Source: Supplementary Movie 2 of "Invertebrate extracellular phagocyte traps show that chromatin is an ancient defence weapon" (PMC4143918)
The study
The authors ask whether defence cells of invertebrates (shore crab, blue mussel and sea anemone) can release chromatin from the nucleus to the outside of the cell, as some vertebrate immune cells do (ETosis), and what part this might play in defence.

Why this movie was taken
It is a test of the nature of the stained material in sea anemone (Actinia equina) cultures. Cells from the mesenteric filaments, enriched for mesogleal phagocytes, were cultured with 0.1 µM PMA (a protein kinase C activator) for 24 h at 10 °C; the enzyme DNAse-1 (100 U/ml) was then added. Green is, according to the methods, Sytox Green, which binds DNA but enters only cells with a damaged membrane, so it marks dead cells or exposed nucleic acid. Single-panel confocal time-lapse, 5 frames covering 80 min; the frame interval is not stated, nor whether the first frame precedes the enzyme. No untreated control is shown. Scale bar 54.27 µm.

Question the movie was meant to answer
Does the green-stained material change in the presence of DNAse-1, and do all stained objects behave alike?

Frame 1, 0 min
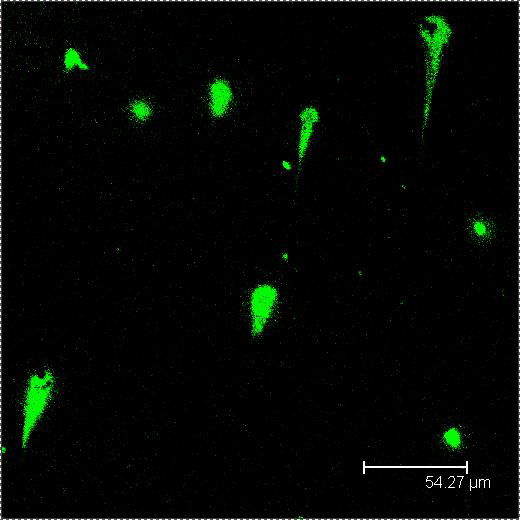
Mesogleal phagocytes are the wandering defence cells of the anemone's mesoglea, the gel between its two epithelia, and they normally engulf foreign material. In vertebrate neutrophils, PMA activates protein kinase C and can drive an oxidative burst, after which chromatin decondenses and spills out as a sticky trap. Whether anemone cells do the same is the question here. DNAse-1 cuts the DNA backbone, so exposed chromatin should fragment and lose Sytox Green, while DNA that is still tightly packed or enclosed should resist longer.

After 24 h in PMA, the stained cells are already in different states. Two hold their signal in compact bodies with dense cores roughly 7 to 11 µm across, probably nuclei of dead, leaky cells, each inside a faint halo. A hazier rounded body and a small forked one are harder to assign. Others have DNA drawn into tapering plumes roughly 25 to 65 µm long, too long for an intact nucleus and consistent with chromatin spilled from the cell. The longest plume's head surrounds an unstained hollow, perhaps a cell remnant or vacuole. The plumes all trail the same way, so fluid flow probably stretched them. Specks of a few micrometres may be chromatin fragments or microbes. Living cells exclude the dye, so the responding fraction is unknown, and passive rupture could also release DNA. Some digestion may already have begun.

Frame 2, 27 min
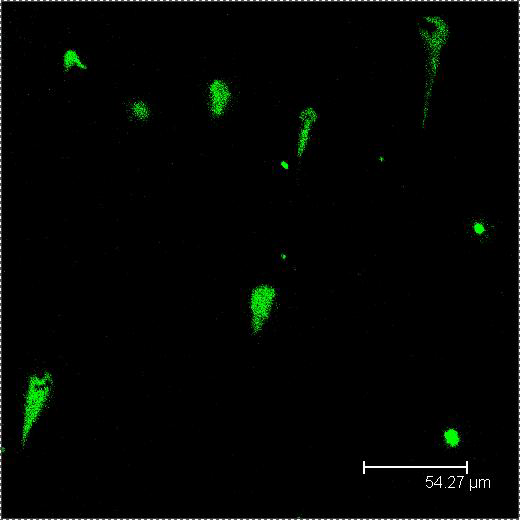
The spilled chromatin is losing stainable DNA, which is what DNAse-1 should do if it reaches open chromatin first. Every plume now carries weaker, grainier Sytox Green signal, between about 45% and 65% of its starting displayed level, and the thin ends of the two slenderest plumes have faded back. The plumes keep their places and main outlines, so they are thinning throughout rather than retracting or washing away. Probably the small enzyme penetrates the loose mesh and cuts it into fragments that diffuse off.

The two compact bodies on the side nearest the longest plume keep bright cores, as does the speck beside the slender plume; tight packing or a surrounding barrier may protect their DNA. Their margins are not spared, however: the halo around the smaller compact body fades about as fast as equally bright parts of the plumes. It could be loose, accessible DNA or simply dimming glow. The hazier rounded body loses about half its signal, so its chromatin may already be loosened.

Bleaching or focus drift could contribute, since background signal also falls sharply, and saturation could hide loss from the brightest cores.

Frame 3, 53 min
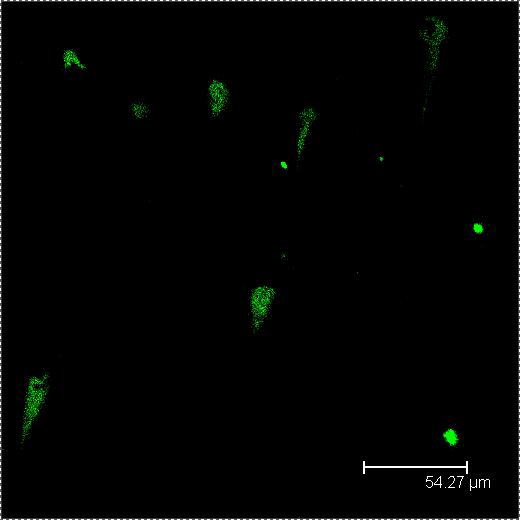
The enzyme appears to be working through the whole depth of the spilled chromatin, not just its thin ends. The broad plumes, densely stained a frame ago, have now become mottled throughout, and the longest plume has lost nearly all its tail while its head and upper shaft persist faintly. A thin strand holds little DNA and is exposed on all sides, so it should disappear first. The plumes still keep their outlines, so the remaining DNA is probably held in place by histones or other proteins while cut pieces diffuse away, though a general dimming would also preserve shape.

The small forked body and the hazy rounded one also fade, so their DNA seems accessible too. The two compact bodies keep bright cores, but the bright area of each shrinks by roughly a quarter. The specks split: of two that began about equally bright, the one above the central broad plume has almost gone, whereas the one between the slender and longest plumes holds. They probably differ in packing or enclosure. The brightest speck, beside the slender plume, also persists. This selectivity makes general bleaching a weaker sole explanation, although local focus could affect objects this small and saturation could still mask losses in the brightest ones.

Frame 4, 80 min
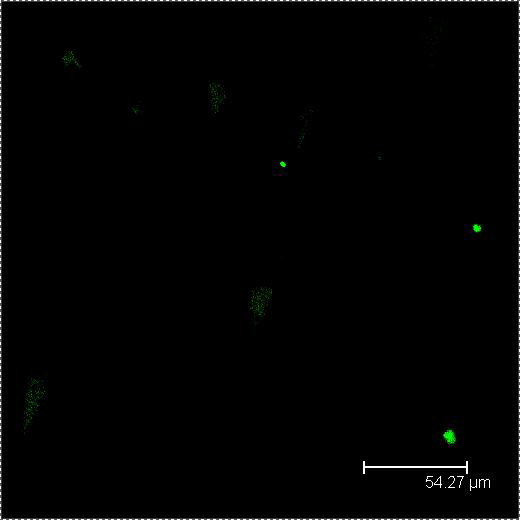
DNAse-1 has probably now cut most of the spilled chromatin into pieces too small to stay in place. The longest plume, head included, has almost vanished, and the slender plume is reduced to scattered grains. The broad plumes still hold a sparse residue within much of their old outline. Thickness is not the whole story: parts of the longest plume that matched parts of the broad ones in brightness a frame ago have lost more, about 95% against 80 to 85%, so its mesh may be looser or better exposed. The forked and hazy bodies follow the same course, so their DNA was probably open to the enzyme too.

The speck beside the slender plume stays bright while the plume a few micrometres away nearly disappears. Uniform bleaching could produce this only if the speck began far brighter than its saturated signal shows. The speck that held out between the slender and longest plumes has now faded, so its resistance was only temporary. The compact bodies persist as bright cores, but each has lost about another third of its bright area and the larger is becoming grainy, perhaps slow digestion from the edge. Calling these objects nuclei remains a guess; microbes or autofluorescent material are possible.

The plumes thus behave like accessible extracellular DNA, but without an untreated control this is not proof, and digestion cannot distinguish active release from rupture.

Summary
In some invertebrate defence cells, as in vertebrate neutrophils, chromatin may leave the nucleus and form a sticky extracellular mesh. DNAse-1 tests whether such material is accessible DNA, because it cuts the backbone and lets fragments diffuse away. At 0 min, after 24 h in PMA, the anemone culture held Sytox Green-stained plumes roughly 25 to 65 µm long, a hazy and a forked body, two compact bodies and specks. By the frame labelled 27 min the plumes had become grainy and the slender ones had lost their tips. By the one labelled 53 min the broad plumes were mottled throughout and the longest had lost nearly all its tail. By the one labelled 80 min the longest plume had almost vanished, the slender one was scattered grains, and the broad ones held a sparse residue; the hazy and forked bodies faded too. The two compact bodies and one speck kept bright cores but shrank. In one further frame, the last, the larger compact body dims throughout, while the smaller one and the speck stay bright. Resistance is therefore graded, probably by packing or enclosure, if this is DNA. If five evenly spaced frames cover 80 min, the interval is 20 min and these labels run late. Living cells remain unseen.

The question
The stained material does change, and the objects do not behave alike. Every plume and the hazy and forked bodies lose almost all their signal, whereas the smaller compact body and the speck beside the slender plume stay bright to the end and the larger compact body fades late. Two comparisons argue best against uniform bleaching because they start at equal, mostly unsaturated brightness: two specks part ways by the third frame, and the longest plume fades faster than equally bright parts of the broad ones by the fourth. Survival of the brightest objects is weaker evidence, because saturation hides how bright they began, and local focus differences remain possible. The study's companion crab movie shows the same pattern of fading strands and lasting compact bodies with DNAse, but again without an untreated control. The descriptive question is answered clearly, the nature of the material only partly: the plumes behave like accessible DNA, and active release cannot be told from rupture.

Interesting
First, the plumes taper in the same direction, and the longest has a hollow head. Chromatin may stay anchored at the cell remnant while flow stretches it. I am fairly confident of the alignment, less of its cause. Imaging release in still medium and under controlled flow, with a membrane dye, would test this.

Second, the smaller compact body, the one nearer the longest plume, loses its faint halo over the first three frames while its core persists, and over the first interval the halo fades about as fast as equally bright plume material. It may have a loosened, digestible fringe around protected chromatin, but dimming glow could look the same, so confidence is low. Unsaturated z-stacks, then membrane permeabilisation before DNAse-1, would help; bacterial probes would check whether the resistant speck is a microbe.

Third, the broad plumes thin while largely keeping their outlines, so proteins may hold a scaffold together. In infected mouse liver, DNAse removed the DNA of neutrophil traps but left most of their histones on the vessel wall (PMC4389265). I am moderately confident of the pattern, but the scaffold is a guess, since general dimming would also keep outlines. Histone immunostaining after digestion, and protease with and without DNAse-1, would test it.

